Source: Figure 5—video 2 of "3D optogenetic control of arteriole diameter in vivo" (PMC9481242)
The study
The authors express the red-shifted opsin ReaChR in vascular mural cells (smooth muscle cells and pericytes) of mice, stimulate chosen vessels through a cranial window with a 1040–1045 nm two-photon laser, and measure vessel diameter by two-photon imaging with a separate laser.

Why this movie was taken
It is a control without opsin. The mouse (PDGFRβ-Cre x floxed YFP) expresses only YFP in mural cells. The grey signal is fluorescent dye in the blood, so it shows the vessel lumen (Texas Red-dextran in the related control figure; not restated for this movie). Red arrows mark two stimulated positions on an artery. A spatial light modulator made four spots, an opposing pair at each position, each scanned in a 12 µm spiral for 100 ms. Total power was about 265 mW, above the 50–200 mW typically used. Shutters protect the detectors during stimulation, so the image briefly darkens. Single panel, 258 x 258 µm. Playback is stated as 4x real time; the frame interval for this movie is not given (usually 3.75 frames per second). No clock or scale bar.

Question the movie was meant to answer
What, if anything, happens to the vessel when high laser power is applied without an opsin?

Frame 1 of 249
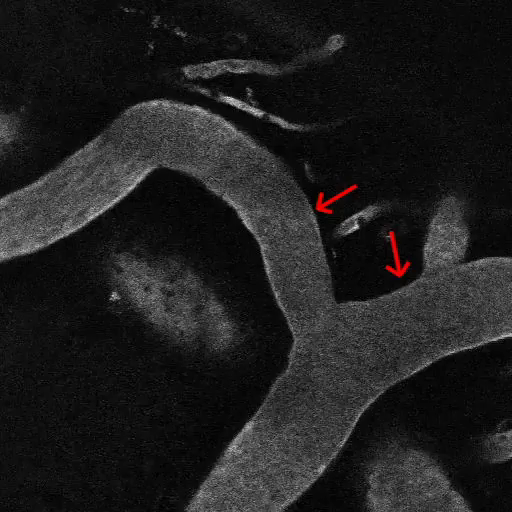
This is a surface artery of the mouse brain at a branch point, and its wall is holding the lumen open at a working calibre. Plasma dye fills the lumen, while the wall is the unlabelled dark border around it. In such arteries, endothelium lines the lumen and smooth muscle cells wrap around it in rings. Muscle tone depends on cytosolic calcium: membrane depolarisation lets calcium in, calcium-calmodulin activates myosin light chain kinase, and the rings tighten. Because flow resistance rises steeply as diameter falls, small contractions can redirect blood.

Here the trunk is roughly 45-48 µm across, the limb with the second target 42-46 µm, and the limb with the first target 32-36 µm. Their edges are smooth and nearly parallel with no local pinch at either marked site, so tone looks even. A side branch leaves beside one target, and thin capillary-sized vessels lie nearby. Dark specks in an out-of-focus vessel could be dye-excluding blood cells, endothelial nuclei or shadows from overlying structures; one frame cannot tell. No dye haze surrounds the artery, so the barrier appears intact.

These mural cells carry only YFP, so light has no opsin channel through which to depolarise them. The experiment asks whether about 265 mW, split over four spots, can still alter tone, perhaps by heating or by nonlinear absorption that injures cells or releases calcium.

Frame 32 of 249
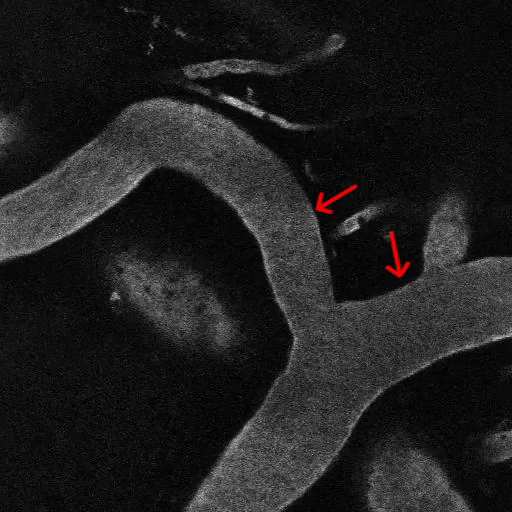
The artery holds its tone steady: over these 31 frames, neither target narrows, and every limb keeps its calibre to within about 0.3 µm. Each acquired image fills two frames here, so at the usual rate this is only about 4 s. The smooth muscle rings are therefore probably holding a constant balance between myosin phosphorylation and dephosphorylation. In awake or anaesthetised mouse cortex, mural-cell calcium oscillates slowly, near 0.1 Hz in ensheathing pericytes (PMC8294852), so this stretch is shorter than one such cycle and cannot rule out slow vasomotion. Dye also stays within the lumen at both sites, so the endothelium shows no sign of leaking.

No shutter darkening occurs, so this is a baseline and not yet a test of whether the wall tolerates the laser.

The dark specks in the out-of-focus vessel keep nearly the same positions, so they are unlikely to be flowing blood cells. They may be cells stuck to the wall, bulging endothelial nuclei or shadows from overlying structures.

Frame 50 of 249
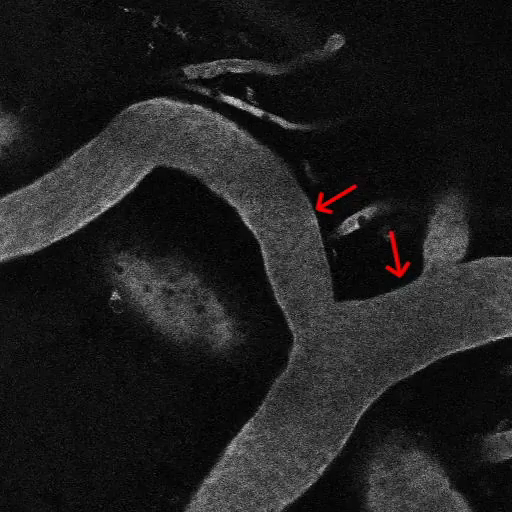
The artery is still holding its calibre. Over these 18 frames (about 2.4 s at the usual rate, since each image fills two frames), the lumen edges at both marked sites, the branch point and the side branch stay in place, with no lasting narrowing or widening. Smooth muscle tone therefore appears steady along the limbs, including stretches away from the targets, and the plasma dye remains confined to the lumen.

A faint ring, like the outline of a cell, shows intermittently beside the bright speck next to the out-of-focus vessel. Because it comes and goes, it most likely reflects noise or a slight change in focal depth rather than a cell arriving or dye leaking. Its identity is uncertain; a perivascular macrophage is one possibility.

No shutter darkening has occurred up to here, so this still extends the baseline, now about 6.5 s long, and does not yet test the wall's response to the laser.

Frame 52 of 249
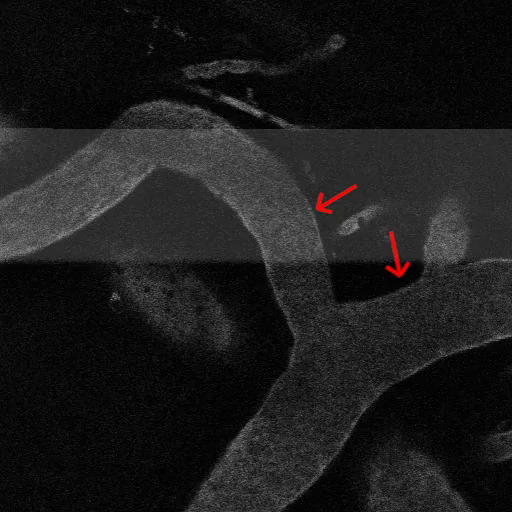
The artery receives the laser pulse in this image, and its wall has not visibly responded yet. The lumen dims to about 60% of its brightness over most of the field. If each stored image averages several scans over about 270 ms, this fits detectors shuttered for roughly the 100 ms of stimulation. A sharp-edged band with raised background crosses vessel and tissue alike, so it is probably stimulation light or the shutter opening or closing, not dye leaking from the artery or a burst of mural-cell signal.

The lumen shows no pinch at either target, although the dimming and the band prevent a fine comparison of the edges. Only about a quarter of a second separates this image from the previous view. Smooth muscle needs time for calcium to rise, myosin to be phosphorylated and the rings to shorten, so this is too early to rule out a heat- or injury-driven constriction. The next few seconds are the real test.

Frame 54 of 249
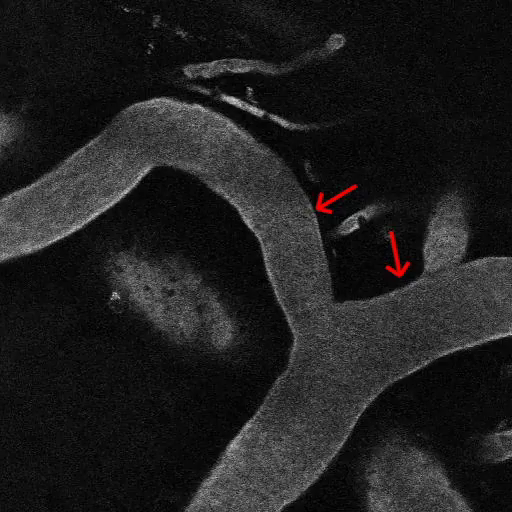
The artery's smooth muscle may just be beginning to shorten about 0.3 s after the pulse (at the usual frame rate). The limb with the second target is narrower by about 0.6-0.8 µm, roughly 2%, and the limb below the first target by about 0.5 µm, while the bend and the far limb keep their calibre. These are only slightly larger than the baseline scatter, so a single image cannot settle it, and neither wall shows a pinch.

The background lift has vanished completely and the dimmed lumen has regained its brightness. Leaked dextran would linger and spread from the wall, so this supports a stimulation or shutter effect rather than barrier failure. The dye edge stays sharp at both targets, with no haze or bright spot to suggest a torn endothelium.

With no opsin, the pulse should open no light-gated channel to depolarise the mural cells. If the narrowing is real, heat or nonlinear absorption would be the likely trigger; the following seconds must test it.

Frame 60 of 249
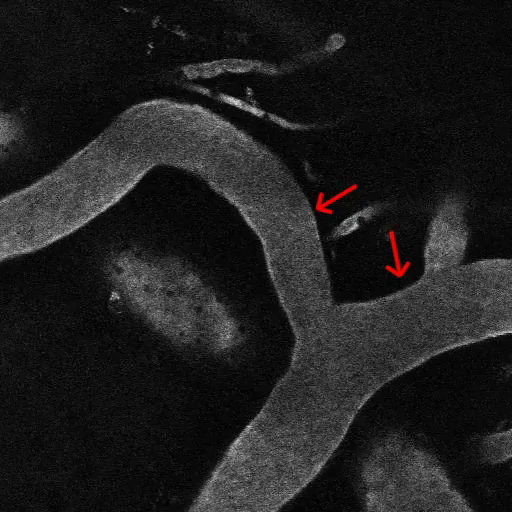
The artery is now contracting, about 1 s after the pulse (at the usual frame rate). Compared with its calibre before the pulse, the lumen has lost about 2 µm (6-7%) at the first target and 3-4 µm (7-9%) at the second target and in the adjoining trunk. The bend has lost 1-2 µm and the far limb just under 1 µm. Smooth muscle rings have probably been shortening since about half a second after the pulse, which suits a calcium rise followed by myosin phosphorylation.

The narrowing involves whole segments and forms no focal pinch at the targets. The deeper, out-of-focus vessels brighten and the small vessel beside the target changes outline at the same time, so the tissue has shifted slightly in depth. That could exaggerate the change, but the far limb narrows far less than the targeted limbs, so a change in optical section alone explains it poorly.

Plasma dye remains sharply confined, so the endothelium shows no leak. These cells have no opsin, so the laser itself, through heat or nonlinear absorption, is the leading suspect.

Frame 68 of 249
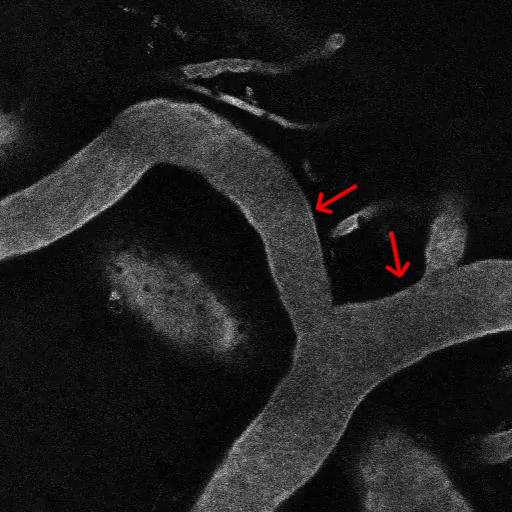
The artery's smooth muscle is tightening quickly and over a long stretch, though without clamping at the targets. About 2 s after the pulse (at the usual frame rate), the lumen is about 4 µm (11%) narrower than before the pulse at the first target, 6 µm (14%) at the second, and 5-6 µm (11-12%) in the trunk. Some 1.5-2.5 µm of that has been lost since frame 60. The bend has lost 2-3.5 µm and the far limb only about 1.3 µm, so the contraction weakens away from the targets on that side. Neither marked site forms a pinch.

The artery does not shift sideways enough to explain this, and a small shift in depth accounts for part of it at most. The narrowing fits a laser-driven calcium rise whose effect reaches neighbouring muscle through gap junctions, which carry changes of membrane potential along arteries in general (PMC12420716). Reduced pressure beyond the constriction could also let segments narrow passively; lumen dye cannot separate these.

Plasma dye still ends sharply at the wall, giving no sign of endothelial rupture.

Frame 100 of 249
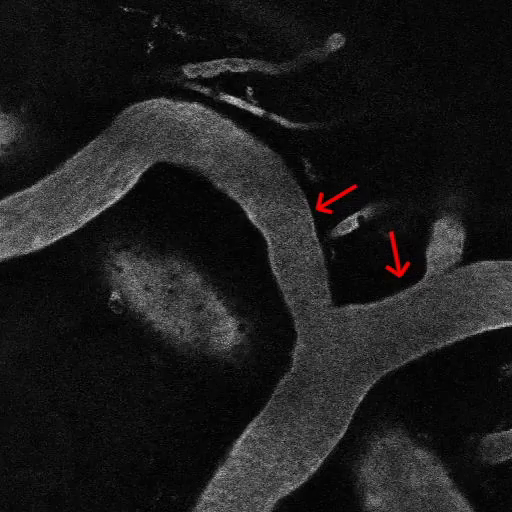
The artery is close to its tightest, about 6 s after the pulse (at the usual frame rate). Since frame 68 it has lost about 1.6 µm more at the first target and 1.5 µm at the second. The total narrowing is now about 5.5 µm (16%) and 7.6 µm (18%), and it is greatest, near 19%, in the limb between the second target and the junction. The bend stands about 8-11% below its starting calibre and the far limb only 3-5%. The trunk near the junction has already passed its minimum and eased by almost 1 µm, so the muscle is not moving as one unit.

The inner lumen edge at the first target's limb has become more scalloped. Uneven shortening of neighbouring muscle rings could fold the lining this way. The side branch is also narrower and shows less of its length; it may be contracting too, or moving in depth as the artery tightens, since the deeper vessels brighten along the same time course.

The course, fast at first and then flattening, suits a brief trigger followed by sustained contraction; without opsin, light-gated depolarisation is not a candidate. Dye stays confined, so no rupture is evident.

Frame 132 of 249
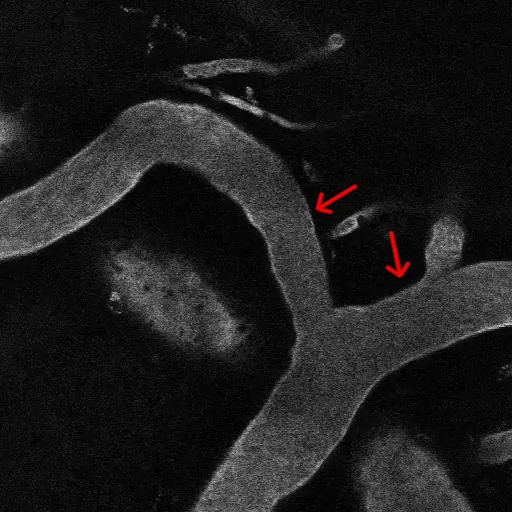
The artery's smooth muscle holds its contraction at the first target but begins to relax elsewhere, about 11 s after the pulse (at the usual frame rate). Over these 32 frames (about 4 s), the first target's limb stays about 5.4 µm (16%) below its starting calibre. The second target eases by nearly 1 µm, to about 16%, and the trunk beside the junction regains a little over 1 µm. The limb on either side of the second target stays near its greatest narrowing, 18-19%.

This uneven course suggests that each segment sets its own balance between myosin phosphorylation and dephosphorylation, rather than following one shared change in focus. The inner edge at the first target stays gently scalloped, consistent with neighbouring rings held at unequal lengths. Neither target forms a tight pinch.

Plasma dye remains sharply bounded at both sites, so the endothelial barrier shows no delayed leak either.

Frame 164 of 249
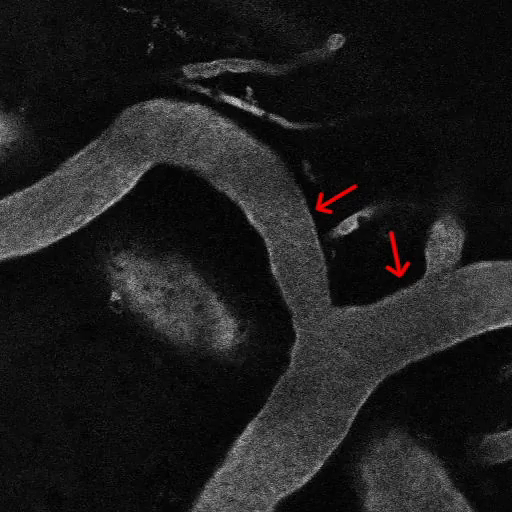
The artery is relaxing slowly and unevenly, about 15 s after the pulse (at the usual frame rate). Over these 32 frames (about 4 s), the second target regains about 1.2 µm and now stands 13% below its starting calibre, and the trunk beside the junction regains almost 1 µm. The limb beside the second target recovers about 0.6 µm, while the first target's limb hardly changes and remains 15% narrowed.

The scalloped inner edge at the first target persists without deepening. Calcium is probably falling, or myosin phosphatase gaining on the kinase, in the segments that widen; the dye reports neither directly. A progressive constriction looks less likely, because no segment is still tightening.

Plasma dye still ends sharply at both targets, so the endothelium shows no delayed leak. No further pulse occurs in this stretch, so it tests persistence after a single pulse rather than the response to repeated stimulation.

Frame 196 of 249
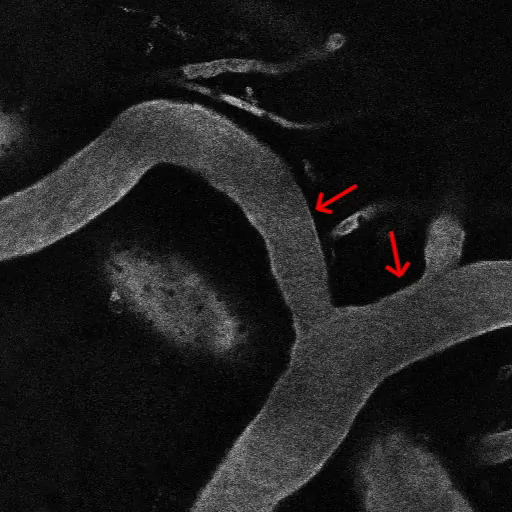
The artery's smooth muscle keeps most of its contraction, with only slight further relaxation about 19 s after the pulse (at the usual frame rate). Over these 32 frames (about 4 s), both targets change by no more than about 0.3 µm, leaving the first about 15% and the second about 12% below their starting calibre. The limb beside the second target widens by roughly 0.6 µm. The bend, trunk and far limb keep their calibre, and the uneven inner edge at the first target persists without deepening into a pinch.

Myosin phosphorylation in the targeted limbs is therefore probably still raised and declining only slowly. The small structure between the targets looks darker in its centre, but its brightness varies no more than image noise would produce, so it says nothing reliable about flow.

Plasma dye remains sharply bounded, giving no sign of a delayed endothelial leak, although lumen dye cannot exclude mild injury in the wall.

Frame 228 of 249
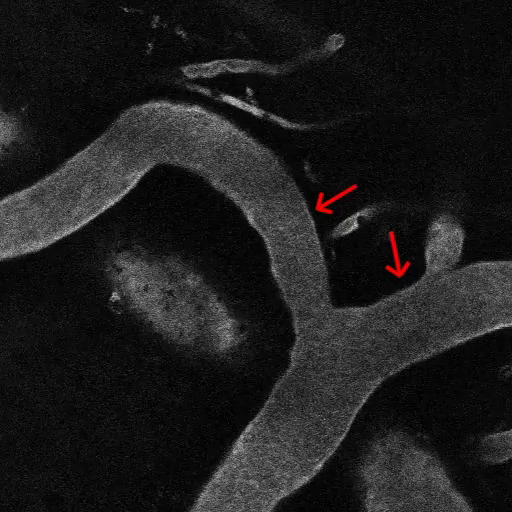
The artery remains contracted about 24 s after the pulse (at the usual frame rate), and only the second target is still visibly easing. Across these 32 frames (about 4 s), that site regains about 0.7 µm and now stands 11% below its starting calibre. The first target's limb stays about 15% narrowed, and the limb between the second target and the junction about 17%. The trunk, bend and far limb do not change measurably.

The uneven inner edge at the first target persists without deepening, so the muscle rings there are probably near a steady balance of contraction and relaxation. The slow, partial recovery argues against a constriction that is still progressing, but does not reveal whether raised calcium, calcium sensitisation or mild injury is holding the rings short.

Plasma dye remains confined at both targets, with no visible delayed endothelial leak.

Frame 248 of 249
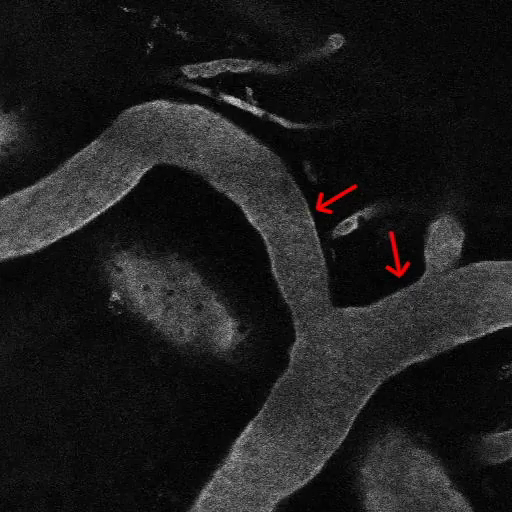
The artery ends the recording still contracted, about 26 s after the pulse if the usual frame rate applies. Over these last 20 frames (about 2.7 s), both targeted limbs and the trunk widen by at most about 0.7 µm. The first target remains about 14% below its starting calibre, the second about 10%, and the limb between the second target and the junction about 16%. The trunk beside the junction has nearly recovered, at 4%, whereas lower down it is still 10% narrowed. The uneven inner edge at the first target remains, and plasma dye still stops sharply at the wall, so there is no visible leak or late spasm.

Overall, mural cells without an opsin contracted within about a second of the pulse and relaxed only partly. At this power, narrowing cannot by itself be taken as proof that an opsin was activated. Heat or nonlinear absorption, acting through raised calcium or mild injury, probably drove the contraction; lumen dye cannot distinguish these.

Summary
Smooth muscle rings set the calibre of this branching brain artery: calcium drives myosin to shorten them. The dye shows only the lumen. Each acquired image fills two frames, so at the usual rate the movie lasts about 33 s. Calibre held within about 0.3 µm through frames 1-51 (about 6.7 s), and one pulse came at frames 52-53.

The artery then contracted. Narrowing was perhaps just beginning at frame 54 (0.3 s), clear by frame 60 (1 s; 2-4 µm at the targets and in the trunk), and half complete within about 1-1.6 s. It reached its greatest extent around frames 72-122 in most segments (3-9 s): about 16-17% at the first target, 18% at the second, 20% between the second target and the junction, 12-13% in the trunk, 9-11% at the bend and 4-5% in the far limb. Relaxation was slow and partial. By frame 248 (26 s) the first target was still about 14% narrowed and the second 10%, while the trunk beside the junction had almost recovered. No dye leaked.

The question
Answered for this vessel. Without an opsin, about 265 mW was followed within a second by a lasting constriction, spread over both targeted limbs and the trunk rather than forming a tight pinch. Frames 50 and 60 show the onset, frame 100 near-maximal narrowing, and frame 248 its persistence. In the companion recording of the same site at about 200 mW, calibre stays within about 2% throughout, so the effect depends on power and spontaneous vasomotion is an unlikely cause. A slight shift in depth accompanied the constriction and may exaggerate it, but does not explain its uneven pattern. Probable mechanisms are heating or nonlinear absorption raising mural-cell calcium, with or without membrane injury; nothing here reports them directly. In another opsin-free artery at about 280 mW, the wall formed small bulges at a target after one pulse and leaked after a second. Here the dye boundary stays intact, which argues against gross rupture, not subtle injury.

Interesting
1. The trunk narrows by about 13% roughly 110 µm from the nearest target, and even the far limb begins within about half a second. Electrical coupling through gap junctions could carry contraction this fast (PMC12420716 reviews such coupling); lower pressure beyond the constriction could add passive narrowing. Confidence: high for the trunk, low for the far limb and the cause. Test: mural-cell calcium imaging with gap-junction block, at several powers.

2. One pulse of about 100 ms leaves the artery contracted for at least 26 s, and segments relax at different rates: the second target recovers almost half its narrowing, the first very little. Sustained calcium entry, calcium sensitisation through Rho kinase, or mild membrane injury could maintain it. Confidence: high that it persists, low on mechanism. Test: longer recordings, Rho-kinase or calcium-channel block, and a membrane-damage dye.

3. The first target's inner edge becomes more scalloped between about frames 68 and 100 and stays so, but does not at 200 mW. Neighbouring muscle rings may shorten unequally, folding the endothelium. Confidence: moderate, because the ripples are small. Test: image the YFP-labelled mural cells with the lumen, in z-stacks before and after the pulse, to see whether indentations match individual rings.

